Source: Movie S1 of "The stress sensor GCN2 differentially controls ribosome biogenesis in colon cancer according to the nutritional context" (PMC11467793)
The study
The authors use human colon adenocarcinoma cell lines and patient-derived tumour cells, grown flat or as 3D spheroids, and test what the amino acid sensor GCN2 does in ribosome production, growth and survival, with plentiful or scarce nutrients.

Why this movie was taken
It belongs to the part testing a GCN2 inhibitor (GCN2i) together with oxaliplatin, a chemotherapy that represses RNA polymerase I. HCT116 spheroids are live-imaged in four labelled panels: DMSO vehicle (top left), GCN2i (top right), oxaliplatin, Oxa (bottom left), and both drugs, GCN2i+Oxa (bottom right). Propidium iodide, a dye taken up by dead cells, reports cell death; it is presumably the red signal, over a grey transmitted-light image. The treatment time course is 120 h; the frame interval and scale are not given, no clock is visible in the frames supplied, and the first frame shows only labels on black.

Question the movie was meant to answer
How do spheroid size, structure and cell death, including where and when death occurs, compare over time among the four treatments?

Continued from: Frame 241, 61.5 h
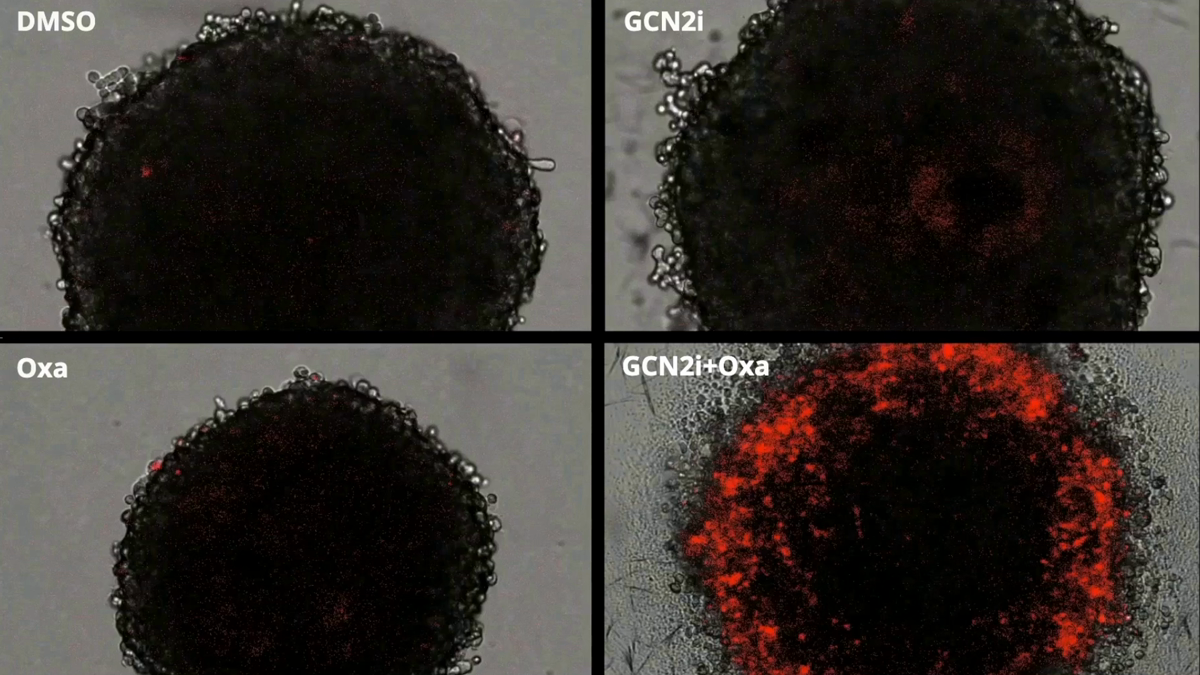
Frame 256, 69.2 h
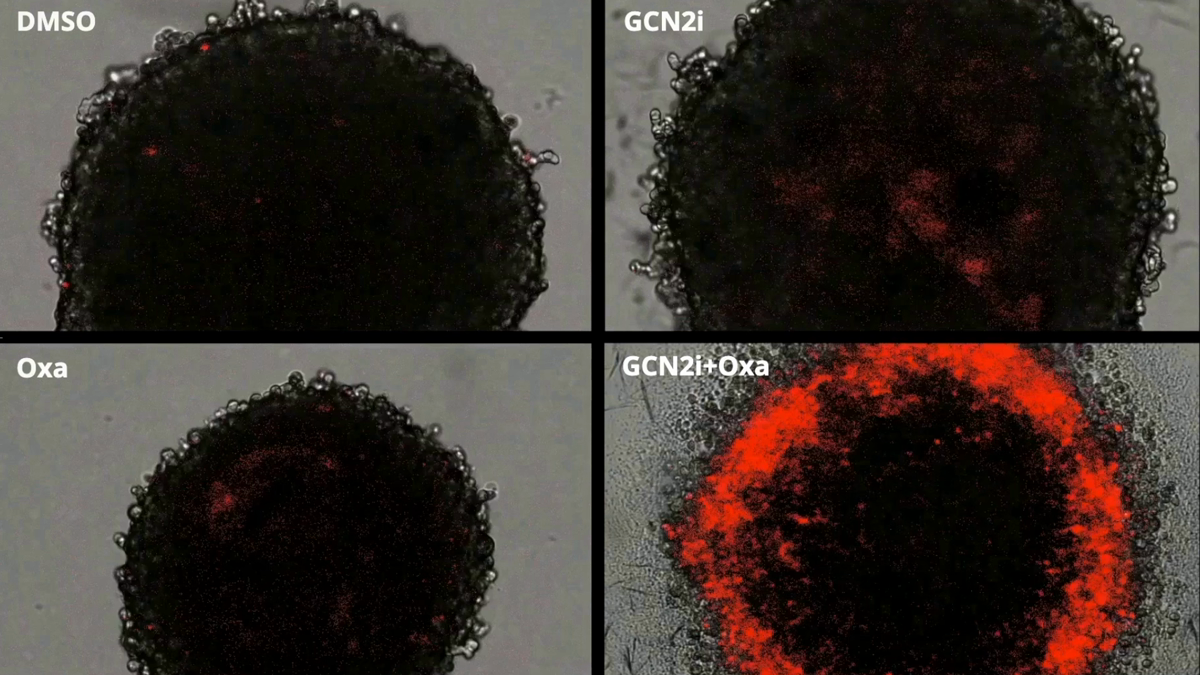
Almost the whole outer zone of the GCN2i+Oxa spheroid has now lost membrane integrity. Propidium iodide clusters that were separate have merged into a dense, nearly closed band, with its brightest sectors where clusters were already thickest. Death is therefore probably filling in among surviving neighbours rather than opening a new site, although more dye binding in cells already dead would also brighten the band. The inner border has not advanced, but the outer edge of the stained band lies about 6% further apart across the spheroid, so dead tissue is either spreading outward or margins that excluded dye have now failed.

Single-drug death looks different. In the GCN2i spheroid the deep haze has strengthened into blurred patches around the overlying opaque body, and Oxa now shows a brighter inner arc where its faint patch lay, while both rims stay cohesive and largely dye-free. DMSO, now nearly as broad as GCN2i, adds only small spots. This strengthens the case for deep death under GCN2i, perhaps in nutrient-poor cells unable to adapt, but out-of-focus death on another face of the spheroid could look similar.

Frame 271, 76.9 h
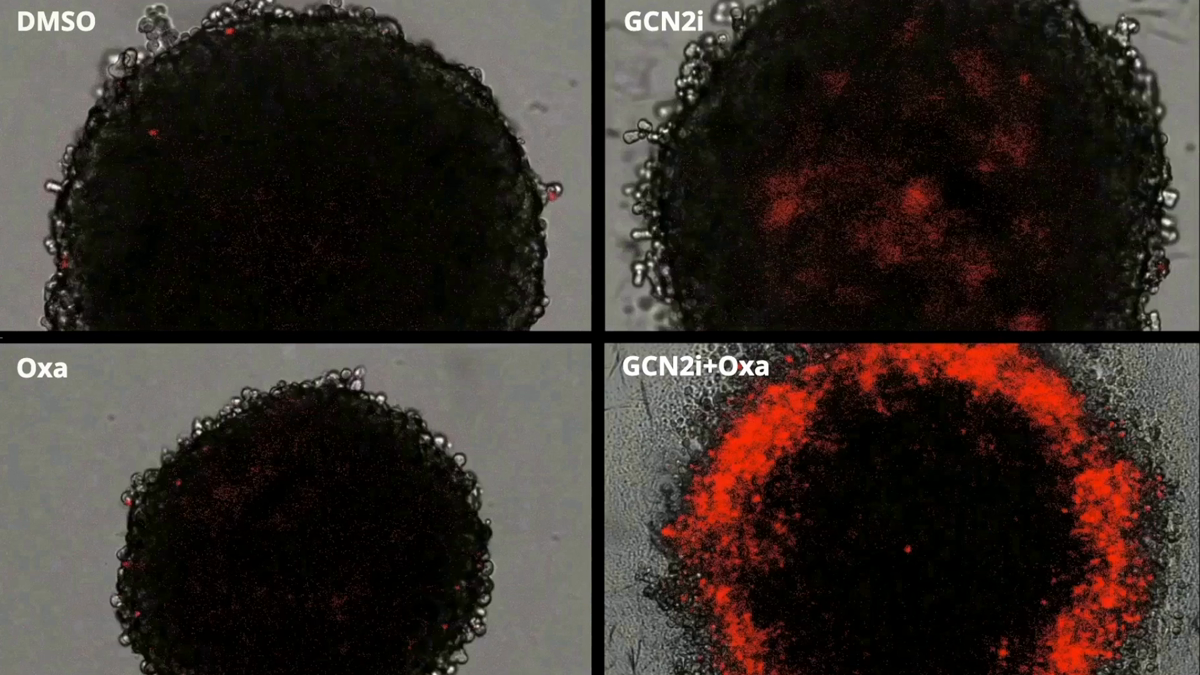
The dead shell of the GCN2i+Oxa spheroid is now loosening rather than thickening. Its propidium iodide band has turned more granular, with gaps between clumps, and on one side it spreads outward as dye-positive bodies enter the halo. Dead cells are probably losing adhesion to their neighbours and beginning to detach; some halo bodies therefore do have failed membranes, although many still show no dye. Death has not visibly advanced inward: the centre is darker apart from an isolated spot, and the lost inner signals more likely reflect focus or rotation than recovery.

GCN2i cells keep their cohesive rim while the deep haze brightens into more patches, favouring continued internal death. The straight edge that crossed it has gone, so an overlying crystal may have shaped part of that pattern. DMSO now shows a faint central speckle too, so some deep signal may reflect ordinary core stress or background. Oxa's inner arc is dimmer but remains at the same site in several images, so a small pocket of dead cells there is more likely than noise; otherwise only scattered rim cells stain in its still smaller, intact spheroid.

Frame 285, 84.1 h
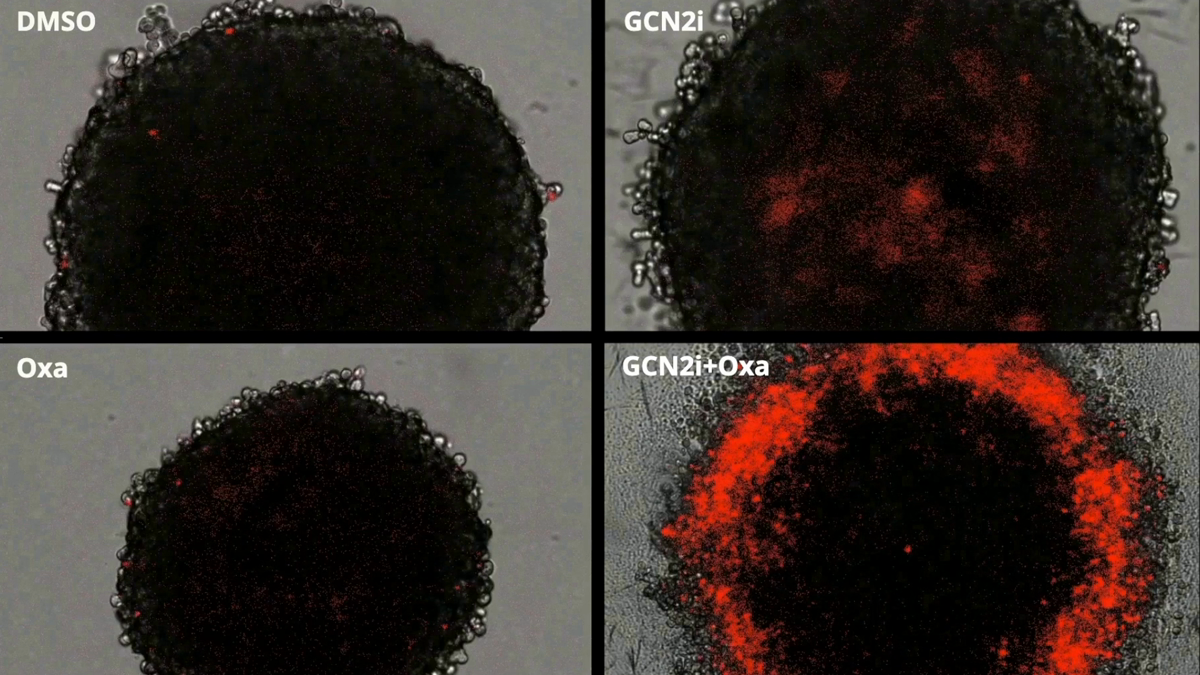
None of the four HCT116 spheroids visibly changes over this interval, and this is very probably one sampled time point being held rather than biology at rest. Even the loosely attached rim cells and the free bodies in the GCN2i+Oxa halo keep their exact places, whereas living, dividing or shedding tissue should shift at least slightly over seven hours. The slight softening of the propidium iodide haze in the GCN2i spheroid is no more than image flicker, so it does not mean that dead cells were cleared or recovered.

The hold therefore cannot show that death has plateaued, and the hours assigned to each step are only approximate. The contrast between treatments stands as before: a broken dead shell around a dye-dark centre with both drugs, patchy deep signal under GCN2i, and a smaller, mostly dye-excluding spheroid under Oxa. Whether the combination's dead shell continues to detach, or its core fails, must await the next sampled image.

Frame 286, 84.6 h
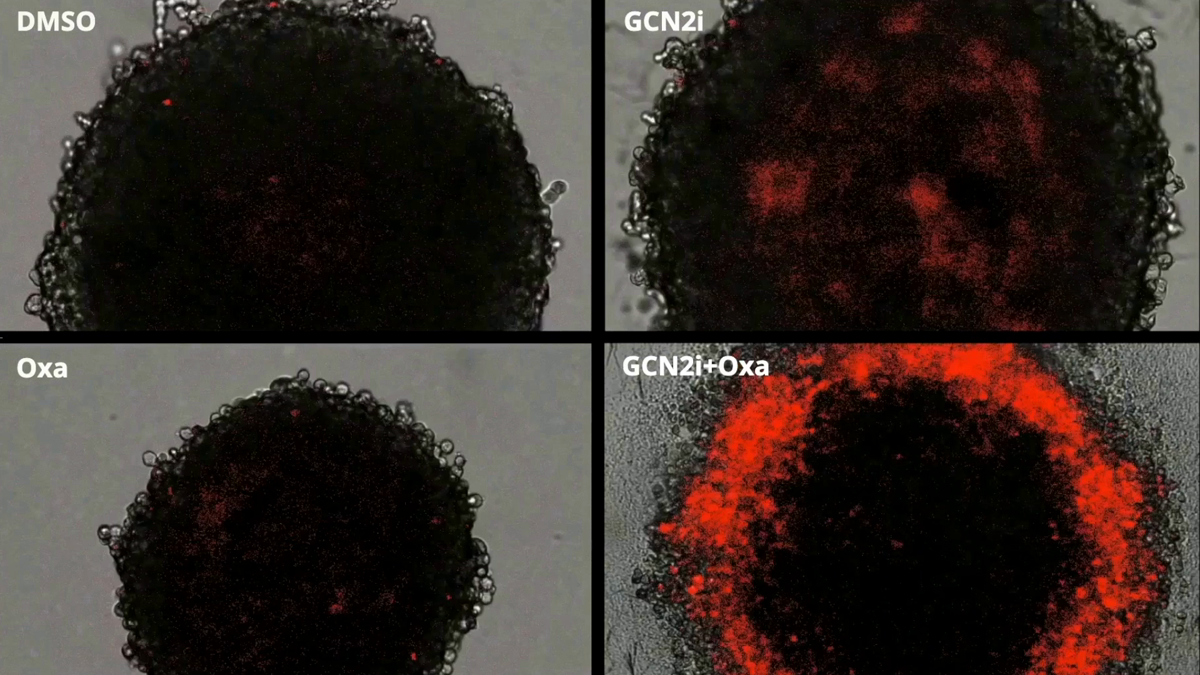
The dead shell of the GCN2i+Oxa spheroid persists into a new sampled image and continues to spread outward slightly, without breaking into the centre. The densest propidium iodide sectors keep their places, and the gap between the upper clusters has partly filled, either because more cells there lost membrane integrity or because loose dead cells settled. The stained band's outer edge is a few per cent wider again and free bodies crowd around it, so dead cells are probably loosening while still caught at the surface. The lone central spot is gone and was probably a mobile dead cell; a few faint specks are too little to show core failure.

In the GCN2i spheroid, the strongest deep patches reappear beside the same opaque body while others rearrange. That favours dead cells fixed in the tissue over noise, though not their exact depth. DMSO cells have broadened their spheroid slightly, consistent with continued growth, and its faint central signal is clearly stronger. Oxa cells remain in a cohesive mass about 9% narrower than at the start, with only scattered deaths and the same faint inner patch, so net shrinkage outweighs visible killing there; unstained fragments or tighter packing could account for the loss.

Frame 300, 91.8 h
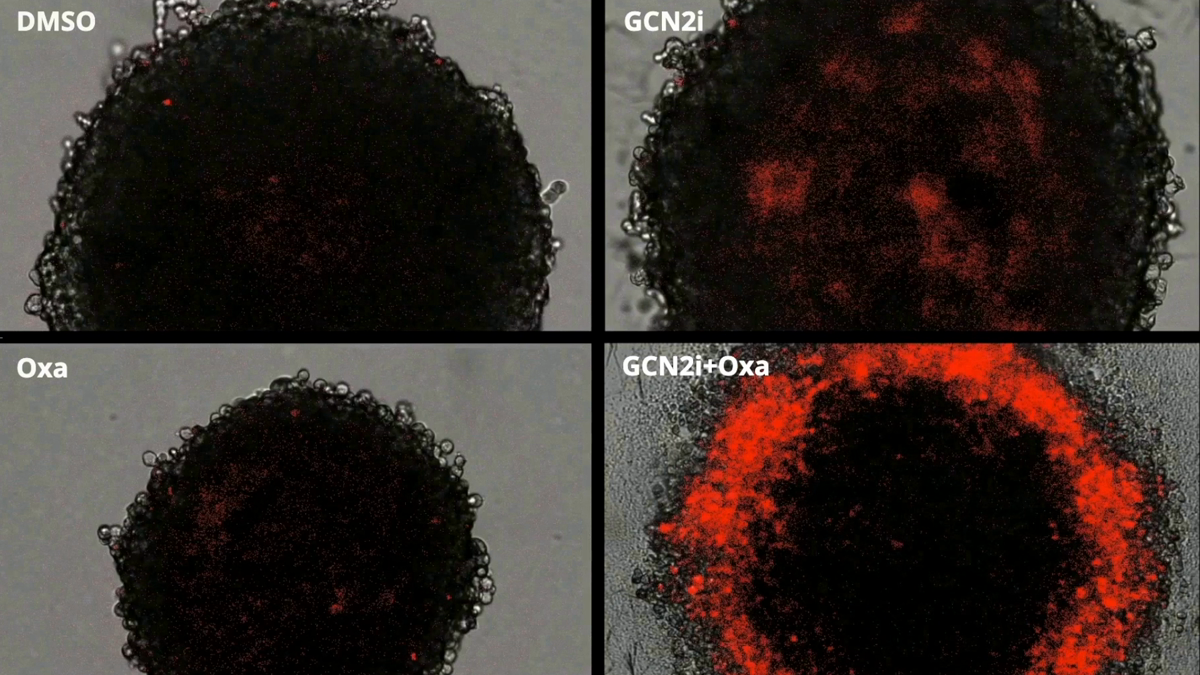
No treatment visibly changes the HCT116 spheroids over this interval: rim cells, the free bodies around GCN2i+Oxa and every dense propidium iodide clump keep their exact places. This is almost certainly the same sampled time point held again, so it does not show that killing has stopped, and the slight dimming of the GCN2i haze is only flicker.

The held image does allow one comparison. The GCN2i spheroid is at least as broad as the combination's dye-dark centre, yet propidium iodide is detectable across its middle. Thickness alone therefore need not hide all central death, which slightly favours dye-excluding cells inside the GCN2i+Oxa shell. It does not prove that they survive, because the dead shell could bind most of the dye before it penetrates, and the GCN2i signal may lie on a nearer face. In other spheroids starvation typically kills the core first; here visible combination death is peripheral, more consistent with drug access or outer-cell proliferation.

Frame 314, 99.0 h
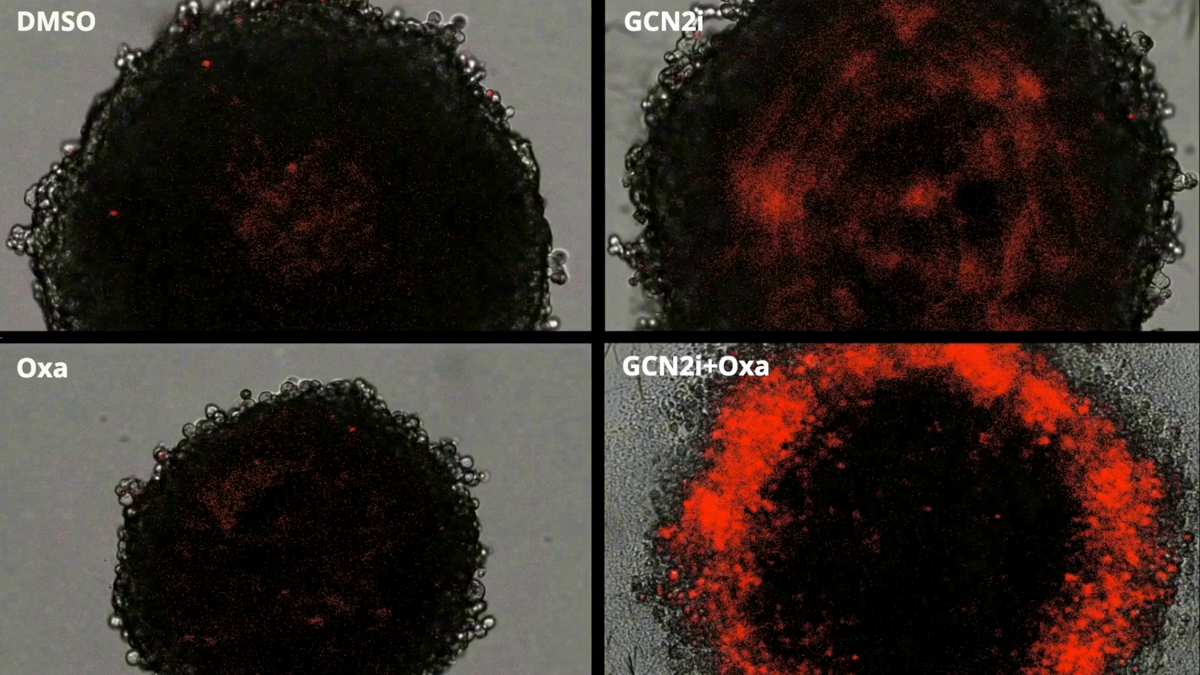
The GCN2i+Oxa spheroid keeps losing its outer tissue, and propidium iodide now also marks a sprinkling of small, discrete spots across the formerly dark centre. These could be the first inner deaths, but loose dead cells lying over the spheroid would look the same. The shell's inner border has hardly moved, while its outer edge frays further as dye-positive bodies spread into the halo, so detachment again outpaces any inward advance of death.

DMSO cells now show a more distinct central patch of dye, about twice as strong as before, in a slightly broader spheroid. Its strengthening over successive images favours real core death, probably from oxygen or nutrient shortage as the tissue grows, so some of the GCN2i deep signal may share that cause. GCN2i's is still stronger and wider, in a spheroid that has itself grown by about half since the start, though its new straight streaks suggest overlying crystals shape it. Oxa's faint inner patch persists at its usual site; its spheroid stays small and cohesive. Everything changed in one step, then held.

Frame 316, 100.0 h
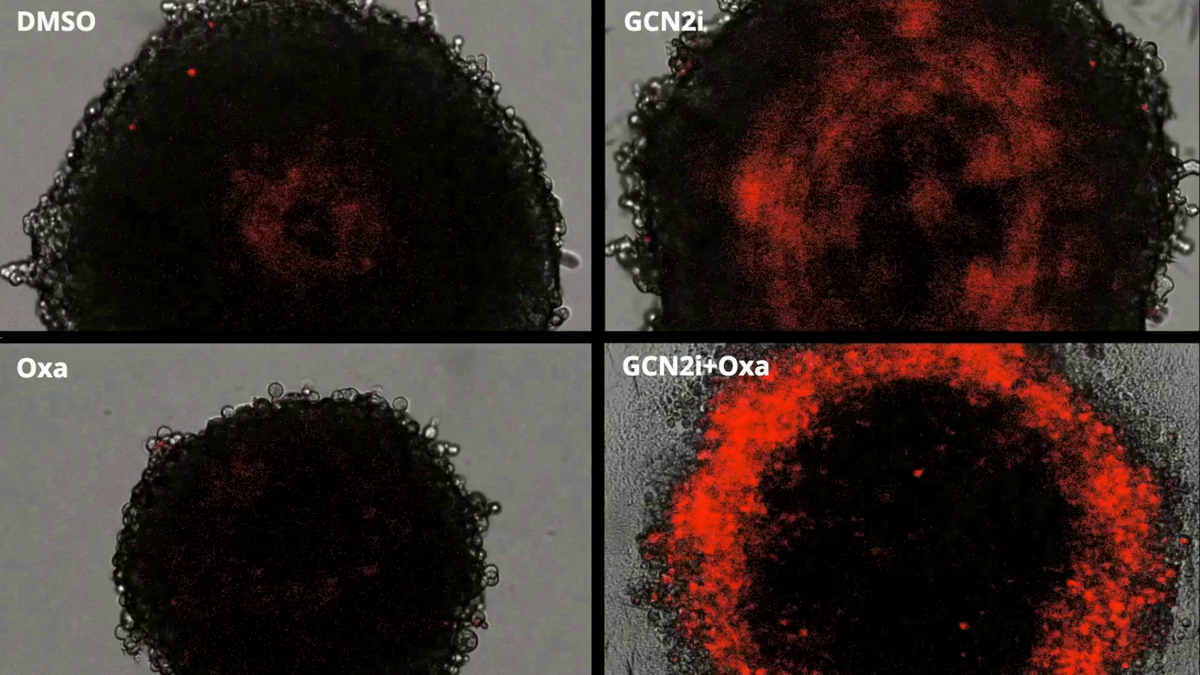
Deep death is now organising into a ring in both DMSO and GCN2i spheroids. In DMSO, the central propidium iodide patch has become a small ring around a dark spot as the spheroid broadens slightly. This fits core cells failing from oxygen or nutrient shortage, while the dark spot may be degraded nucleic acid, poor dye access or light loss. GCN2i cells show a much wider, stronger ring of patches beneath a cohesive rim. One possibility is that without GCN2 they fail at milder shortage, nearer the surface. The straight streaks have softened, so crystals explain less of this pattern.

In GCN2i+Oxa, the dead shell has filled in at its upper part but has not advanced inward. The sprinkling of central specks has mostly gone, leaving two brighter spots, so those were probably loose dead cells rather than first inner deaths. A dark centre inside the DMSO ring also weakens my argument for core survival here. Oxa's inner patch is dimmer but still detectable at the same site, so death there is limited and not clearly spreading; its spheroid stays small and intact.

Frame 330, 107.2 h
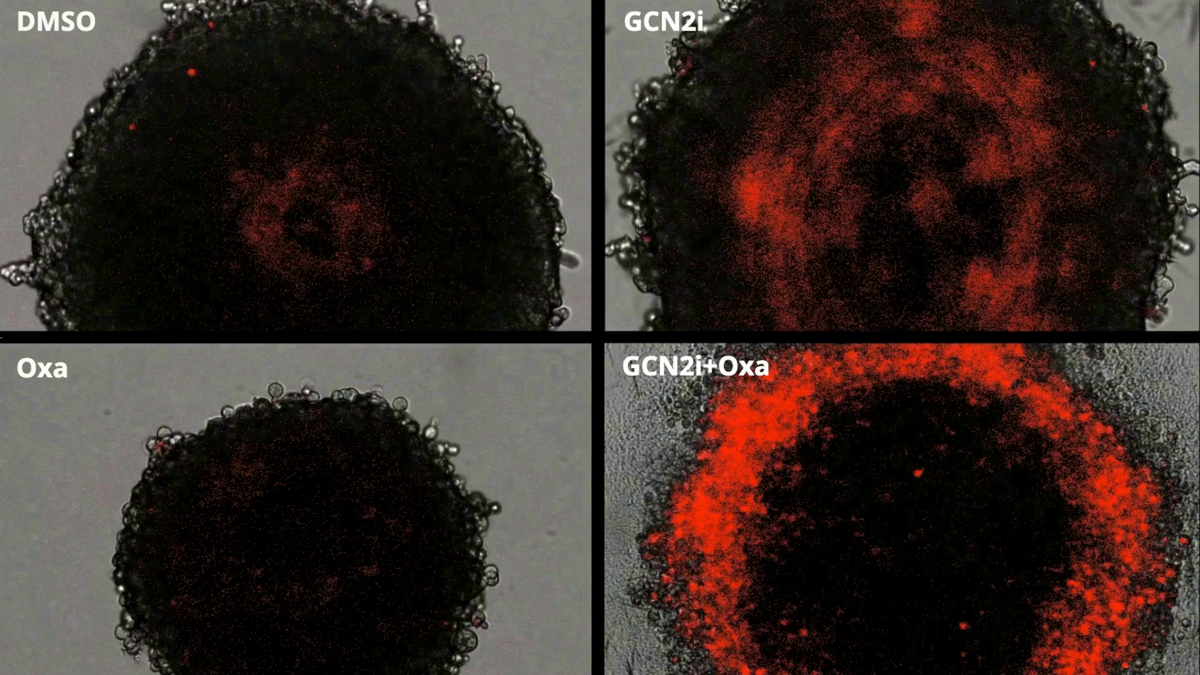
The HCT116 spheroids do not visibly change in any treatment. Rim cells, halo bodies and the two bright spots inside the GCN2i+Oxa shell all keep their places, so this is almost certainly the same sampled image held again and cannot show that death has stopped.

The held image does show that the combination is not simply a stronger version of GCN2i alone. GCN2i cells carry propidium iodide as a blurred ring inside a largely dye-free outer layer, whereas the combination kills that outer layer itself, where individual dead cells or clumps can be picked out. Fresh medium probably spares outer cells lacking only GCN2 signalling, while added platinum damage and loss of ribosomal RNA synthesis may remove that protection. Oxa cells form the smallest spheroid and no clear inner ring, which fits shorter diffusion distances limiting core starvation, although their weak inner signal could also reflect focus or light loss.

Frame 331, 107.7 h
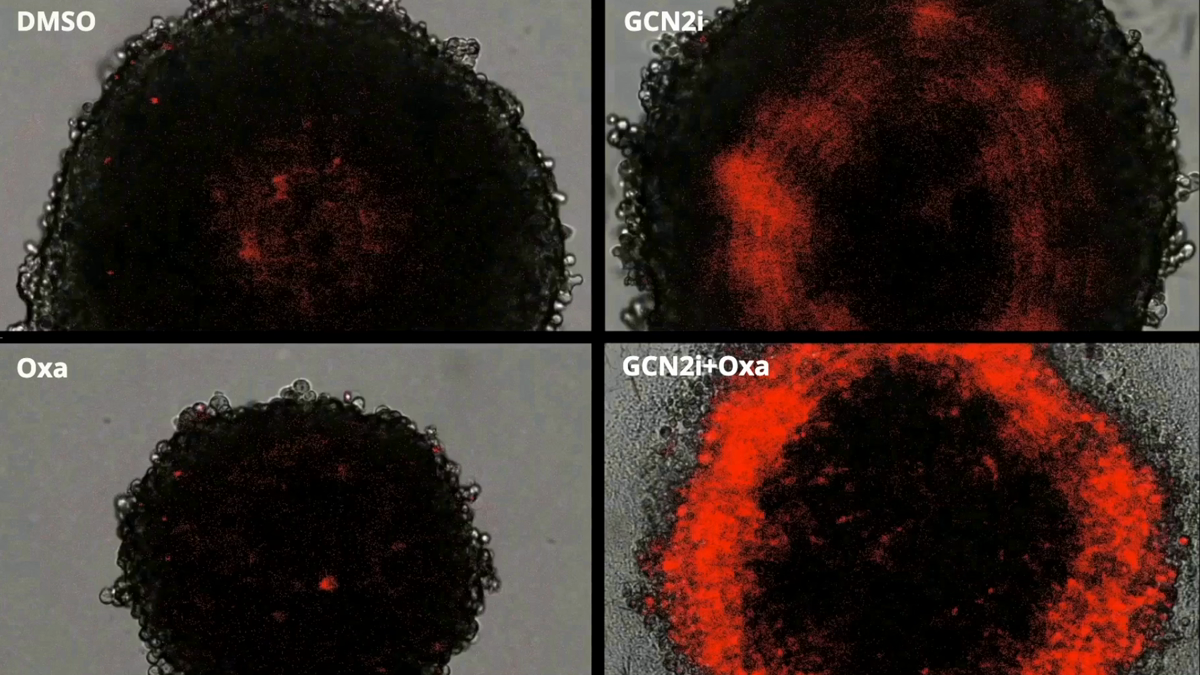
Dead cells in the GCN2i spheroid now form a clearer, wider ring: propidium iodide strengthens and merges along one side, while the inner patches that crossed the middle largely fade. Cells around a deep, starved zone are probably still losing membrane integrity, beneath an outer layer that stays mostly dye-free. Dead cells do not recover, so the fading centre more likely reflects nucleic acid breakdown, a focus shift or light loss. This undercuts my earlier argument that central dye under GCN2i favoured survival inside the combination's dark core.

The GCN2i+Oxa shell becomes denser, especially along its upper sector, where its inner edge is now more ragged. Short streaks and specks reappear across the centre; inner deaths are possible, but similar specks vanished before. DMSO cells form a slightly broader spheroid, and their central dye has spread outward from a compact ring into a wider, mottled patch with a few bright spots, so core death is enlarging even though the ring shape was not stable. Oxa cells add one bright inner spot and stay small and cohesive.

